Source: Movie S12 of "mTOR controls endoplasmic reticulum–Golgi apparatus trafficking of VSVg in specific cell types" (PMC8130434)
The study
The authors follow a model cargo protein, VSVg, between the endoplasmic reticulum (ER) and the Golgi apparatus in living cells, and test whether mTOR inhibition or loss of TSC1 affects its transport.

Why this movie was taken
It shows primary human skin fibroblasts from the shagreen patch of a tuberous sclerosis complex patient with a TSC1 mutation (c.1729G>T, p.E577*); healthy-donor fibroblasts were filmed separately. Cells were electroporated with the RUSH construct: VSVg fused to EGFP is held on an ER hook until biotin, added at 0 min, frees it. The single grey channel is VSVg-EGFP; no separate Golgi marker is described for the live imaging. Spinning-disc maximum projections of z-stacks, one every 2 min; the printed clock runs from 0 to 88 min. Single panel; scale not given.

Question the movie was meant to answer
Where is VSVg-EGFP in patient cells after biotin is added, and how does its distribution change over time?

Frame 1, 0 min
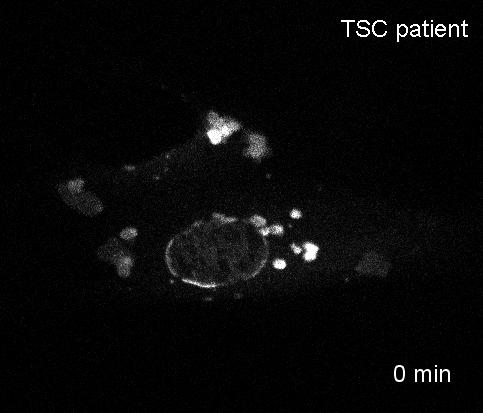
A fibroblast from the patient's skin lesion is holding its cargo in the ER at the moment of release. VSVg, a viral membrane glycoprotein, is bound to an ER-resident hook; in RUSH systems generally, biotin displaces the cargo from streptavidin on the hook. Freed VSVg normally enters COPII carriers at ER exit sites, moves along microtubules to the Golgi beside the nucleus, and then travels in post-Golgi carriers to the plasma membrane. TSC1 stabilises TSC2, which restrains Rheb and so mTORC1. The movie asks how cargo travels in cells carrying a truncating TSC1 mutation, although one mutant allele need not mean complete loss of TSC1.

VSVg-EGFP now outlines the nucleus as a thin rim, strongest along one edge. This is the nuclear envelope, which is continuous with the ER, so the rim fits retained cargo. The peripheral ER network is barely visible, probably because it is thin and dim beside the brightest structures. Compact bright bodies cluster at one side of the nucleus, and larger patches lie farther out. Since they are present at time zero, they cannot be taken as Golgi arrival; they may be ER-derived aggregates of hook and cargo, lysosomes, autofluorescent material or electroporation debris. Whether they gain or lose signal will help separate these.

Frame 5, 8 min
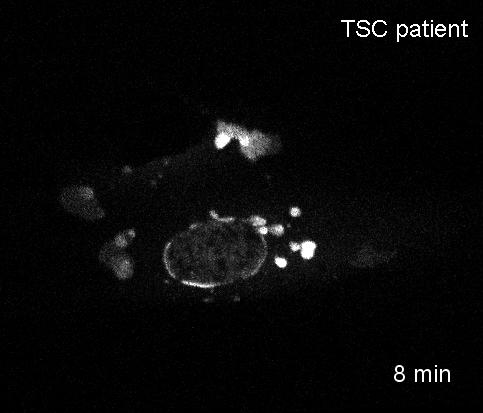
VSVg-EGFP has not visibly left the ER in bulk after 8 minutes. The nuclear envelope still carries its rim, if anything slightly brighter, with the same strong edge, and no new compact, ribbon-like structure has filled beside the nucleus. In other RUSH cells cargo can be enriched at the Golgi within 20 minutes of biotin [PMC7390636], so this is too early to call a delay: biotin must enter, displace the hook, and cargo must load into COPII carriers. A small early flux could go unseen beside the bright structures.

The round juxtanuclear bodies hold their places and roughly their brightness, which suggests stores or aggregates rather than a Golgi receiving cargo. The peripheral patches behave differently. Two neighbours at the upper margin spread toward each other and become continuous within about 4 minutes, and the patch at the base of the long extension flattens and dims. Such deformation makes inert debris unlikely there; they are probably pliable membrane, either ER sheets or moving cell-edge folds, and their change need not reflect cargo release.

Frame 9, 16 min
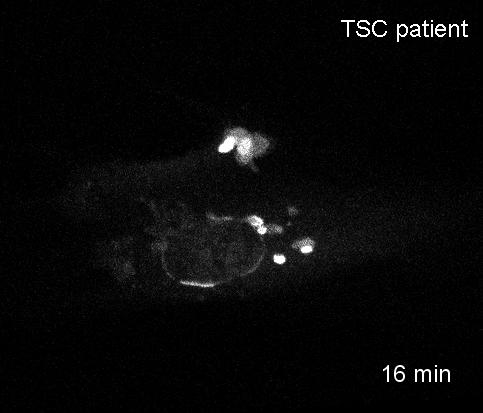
Cargo now appears to be leaving its ER stores, the outlying ones first, and the first candidate for Golgi arrival is showing. Two patches at the end of the cell away from the long extension begin to fade at about 10 minutes and are nearly gone by 16. The nuclear envelope follows: its VSVg-EGFP rim slips a little by 14 minutes, then drops clearly by 16, when it is dimmed but still traceable. Its strongest edge holds until 14 and then starts to fall as well. At 14 minutes a barely visible haze, and at 16 a faint, irregular mesh, lies against the nucleus on the side away from the bright bodies. This fits freed cargo draining through the continuous ER and collecting in early Golgi or pre-Golgi membranes, but the mesh is dim and could still be ER; growing brightness would support Golgi.

Some juxtanuclear bodies fade while others stay bright, and a weak haze spreads through the cell body and its extension. Releasable ER stores might drain this way, with the persistent bodies giving up cargo later or not at all. Total VSVg-EGFP signal stays almost constant, so redistribution explains the fading better than bleaching does.

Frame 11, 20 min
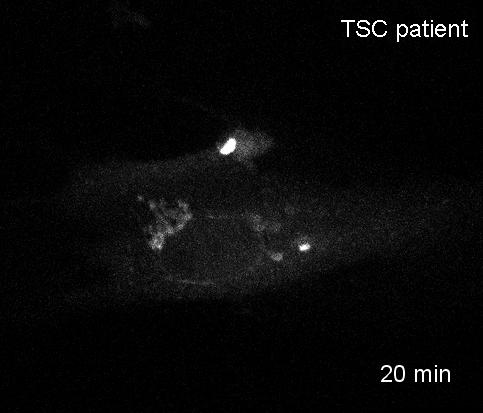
The ER is now emptying while the Golgi fills. The faint mesh beside the nucleus is clearer at 18 minutes and by 20 has become a branched, knotted structure curving around one end of the nucleus, the form and place expected of a fibroblast Golgi ribbon. Over the same four minutes the nuclear envelope loses most of its VSVg-EGFP, including its strongest edge. Bleaching or a brightness change alone cannot explain loss in one compartment with gain in another, so the earlier Golgi candidate is now well supported. Small puncta become numerous in the cytoplasm at 20 minutes, as expected if ER-derived carriers link the two, although none is followed from one to the other.

Most juxtanuclear bodies also dim, including one that was very bright at 16 minutes. The diffuse part of the upper-margin patch fades too, probably as an ER-connected store draining. The haze over the cell body and the long extension keeps rising, so cargo from the compact stores is spreading widely as well as reaching the Golgi. Two compact cores stay bright and may be aggregates or unrelated autofluorescent material.

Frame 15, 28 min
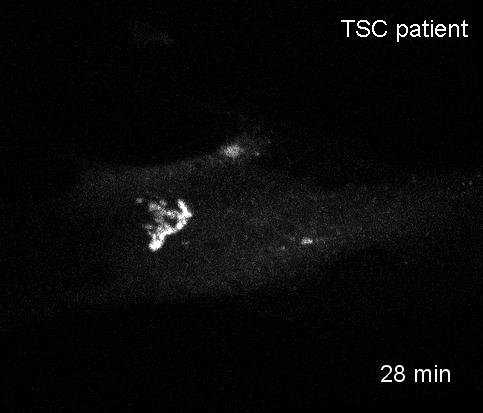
The Golgi is now the main compact VSVg-EGFP store, and cargo is still arriving faster than it leaves. Its ribbon keeps the same outline and place beside the nucleus but brightens more than threefold from 20 to 28 minutes, with its brightest parts now at the display limit, so existing cisternae are filling with cargo. Meanwhile the nuclear envelope rim fades almost completely by 24 minutes, as do the dimmer juxtanuclear bodies, as expected if the ER is nearly drained.

The two compact cores now lose much of their signal while the Golgi gains. That makes stable autofluorescence unlikely and favours slowly releasing ER stores, the one at the cell edge loosening into a diffuse patch as it dims.

Small puncta are most numerous at about 22 to 26 minutes and from 22 appear far out in the long extension. Because they peak while the Golgi fills, many are probably ER exit sites or inbound ER-to-Golgi carriers, but two-minute sampling cannot show their direction. The haze over the extension also climbs by about a third. Some of it may already be cargo at the surface, so haze alone cannot later be read as newly exported cargo. Net export from the Golgi is not yet evident.

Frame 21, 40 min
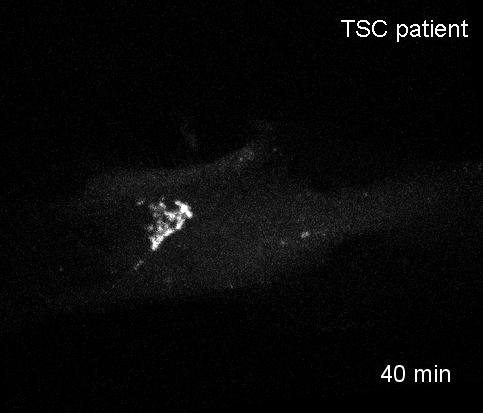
Cargo flow through the Golgi passes from balance to net export. From 28 to 34 minutes the ribbon neither clearly gains nor loses VSVg-EGFP, so departures roughly match arrivals. From 36 minutes it declines, and by 40 it is down by about a fifth, with its lower end thinner and parts of the mesh dimmer. Total signal falls much less, so bleaching is at most a small part of this. At 40 minutes a short, broken streak lies in line with the thinning end, pointing toward the cell margin. It is probably a tubular post-Golgi carrier or a row of carriers on a microtubule, but one frame cannot prove its direction.

Arrivals should be falling because the edge store steadily fades to a faint haze, the small body on the nucleus's other side also dims, and puncta become fewer in the extension. The haze over the cell body and extension hardly changes, while the thin sheet at the opposite end of the cell brightens slightly, an early hint of delivery to the surface.

The cell is also changing shape: the long extension narrows by about a sixth. A faint patch beyond the upper margin moves steadily toward the cell, probably a withdrawing protrusion or membrane fold rather than cargo traffic.

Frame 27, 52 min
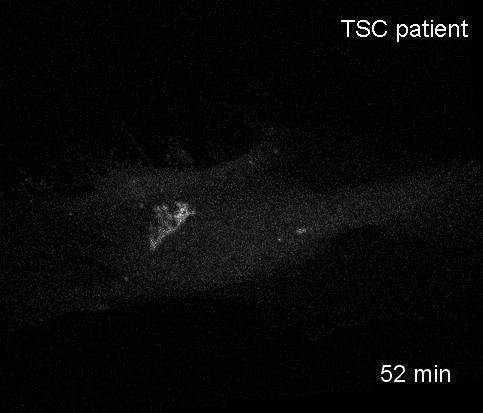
The Golgi is now exporting far more VSVg-EGFP than it receives, and cargo is probably building up at the plasma membrane. The ribbon loses roughly two thirds of its signal from 40 to 52 minutes but keeps its outline and place, so the cisternae are losing cargo without the organelle breaking up. Over the same interval the haze strengthens modestly over the cell body, its extension and the thin sheets at the cell's flanks. The gain in the thin sheets fits surface membrane best, and total signal falls only slightly, so bleaching cannot explain the Golgi's loss. Some of the rise over the body and extension could come from thickening as the extension narrows further.

From about 44 to 46 minutes, fine hair-like projections appear beyond the upper margin, where the inward-moving patch has just met the cell, and beyond the end of the cell opposite the extension. They are probably retraction fibres left by a withdrawing edge, and their labelling fits surface membrane better than ER.

The streak near the Golgi tip is gone by 42 minutes, and other puncta come and go near the cell margins, brightest around 46. They are probably post-Golgi carriers, although their paths and fusion are not resolved. One compact body across the nucleus persists, so it may hold cargo that leaves slowly or not at all.

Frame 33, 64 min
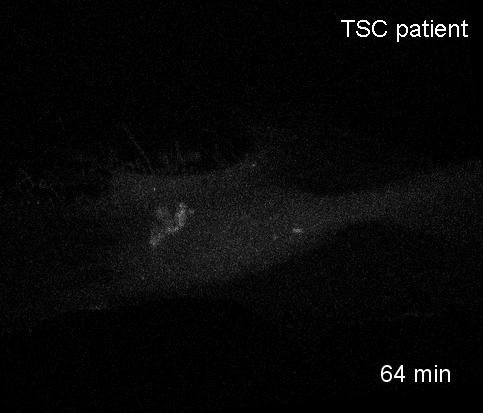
The Golgi keeps emptying, with little new cargo arriving to replace what leaves. Its ribbon loses more than half of its remaining VSVg-EGFP from 52 to 64 minutes, ending at roughly an eighth of its peak, and the branch on its outer side fades most, leaving a thinner, fainter curved strand in the same place beside the nucleus. The slow loss, without scattering of the ribbon, fits continued post-Golgi export rather than Golgi breakdown. Total signal stays nearly level, so bleaching is unlikely to account for the decline.

The plasma membrane is probably now the larger VSVg-EGFP pool. The haze rises slightly over the cell body and is as bright over the nucleus as beside it, as expected of membrane covering the nucleus and not of cargo in ER or cytoplasm, which the nucleus would exclude. A projection still cannot show fusion, and the cell may be thickening there as it draws in.

Small puncta still come and go, but fewer are evident by 64 minutes, as expected with less cargo left to ship. The long extension narrows by about another fifth, and the fine projections persist along the upper margin and at the opposite cell end, so the cell is withdrawing edges and probably leaving retraction fibres coated with surface VSVg-EGFP.

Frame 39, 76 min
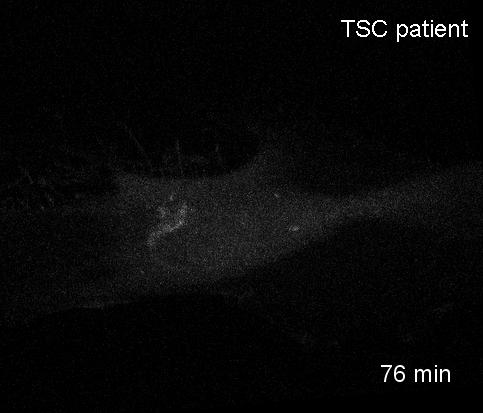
The Golgi is approaching its low residue of VSVg-EGFP, and its release has slowed. The ribbon loses only a little signal between 64 and 76 minutes, most of it by about 70, and keeps its curved shape beside the nucleus, so the slowing probably reflects how little cargo is left. The haze over the cell body rises only slightly, fitting a large surface pool that late deliveries barely change. The compact body across the nucleus also dims a little, so it probably still releases cargo slowly.

A small punctum between the Golgi and the upper margin drifts gradually toward the ribbon. If it is the same body throughout, this inward path does not suit an outgoing carrier; it may be an endosome carrying internalised VSVg or a late ER-derived carrier.

The long extension continues to narrow, to about half its width at 28 minutes. The fine projections remain visible as the adjoining upper margin becomes more concave, and more of them stand out in the fan beyond the cell's other end, supporting retraction fibres with labelled surface membrane.

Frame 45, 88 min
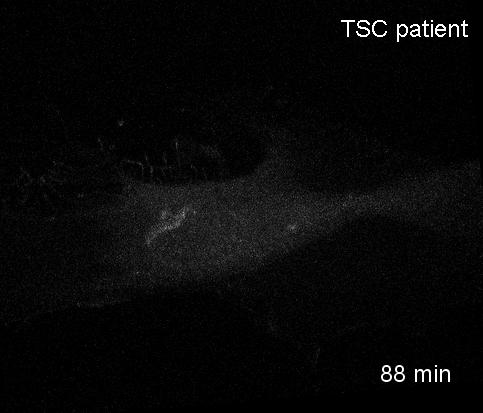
The Golgi has reached a near plateau, holding a small VSVg-EGFP residue while most remaining cargo is probably at the plasma membrane. From 76 to 88 minutes the ribbon loses little signal, but the gap between its two upper arms narrows and it settles into a more compact wedge beside the nucleus. Slow export, perhaps balanced by late or recycled arrivals, could explain this. The inward-drifting punctum is no longer separate after 76 minutes; it may have joined the ribbon, but fusion is not resolved. The body across the nucleus barely changes.

The long extension stops narrowing. The fine projections stay labelled as the upper margin draws back a little. The long oblique one is lost between about 84 and 88 minutes, while shorter ones look kinked, as retraction fibres do when they detach or go slack. The fibres beyond the cell's other end are now the sharpest of the movie, and one carries a bright bead.

In this cell, cargo left the ER, filled the Golgi by about 28 minutes, then mostly left it from 36 minutes. Whether the TSC1 mutation alters that timing requires comparison with many healthy-donor cells.

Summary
RUSH holds VSVg-EGFP on an ER hook until biotin frees it, so the cargo should leave as one wave through ER exit sites, Golgi and post-Golgi carriers. At 0 min the patient fibroblast carries cargo in its nuclear envelope, part of the ER, and in compact bodies and patches that are probably ER stores. Outlying patches fade from about 10 min; the envelope drains mainly between 14 and 20, while a juxtanuclear mesh appears at 14–16. By 20 min the mesh is a recognisable Golgi ribbon. It fills until 28 min, with many puncta in the cytoplasm, holds level to about 34, and falls from 36, to roughly a third of its peak or less by 52 and an eighth by 64, without scattering. Total signal changes by only about a tenth, so cargo is mainly redistributed rather than bleached. Haze rises first while the ER empties and again, modestly, as the Golgi empties; thin cell sheets and fine projections become labelled, which suggests delivery to the plasma membrane. Meanwhile the long extension narrows by half and edges withdraw. Carrier paths and fusion were never resolved.

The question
In this patient cell, VSVg-EGFP is in the nuclear envelope and probable ER stores at 0 min, begins reaching the Golgi at about 14–16 min, is concentrated there at 28–40 min, and is mostly dispersed, probably at the cell surface, by 64–88 min. The movie answers clearly for ER-to-Golgi passage (0, 16, 20 and 28 min) and for Golgi emptying (40, 64 and 88 min). It answers only partly for the final destination: haze over the nucleus and in thin sheets favours the surface, but no Golgi or surface marker is present and the cell changes thickness. In the study's movie labelled Ctrl, a fibroblast with similar bodies shows its Golgi mesh only from about 40 min, peaks near 78 and is still bright at 88. The shTSC1 fibroblast (mesh at about 10–12 min) is likewise earlier than its pLKO control (about 26–30). These pairs agree with faster ER-to-Golgi passage when TSC1 is impaired, but each is one cell against one, and the Ctrl cell began with more bright bodies, so expression or storage could also set the delay.

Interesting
1. Cargo stores empty in sequence: outlying patches first, then the nuclear envelope, then compact cores, with one body still faint at 88 min. Fibroblasts in the Ctrl and pLKO movies hold similar bodies that also fade after release, so they are not specific to the patient. Organised or aggregated ER may release cargo slowly. Moderately sure; image an ER marker and the hook alongside VSVg, with and without biotin, plus a lysosome marker.

2. The upper margin and the cell end opposite the extension leave fine labelled projections from about 44–46 min; some later kink, vanish or carry a bead. They are probably retraction fibres carrying newly delivered VSVg, and some might shed membrane, although one faint line outside the upper margin was already visible at 0 min. Fairly sure of surface membrane, less of fibre type; test with surface antibody on unpermeabilised cells, a membrane dye and migrasome markers such as TSPAN4.

3. The Golgi narrows to a compact wedge as it empties and keeps a residue. Cisternae may reshape with cargo load, or dim parts may simply drop out of view; the residue may be recycled cargo. Low confidence; test with an independent Golgi marker and blocked endocytosis.

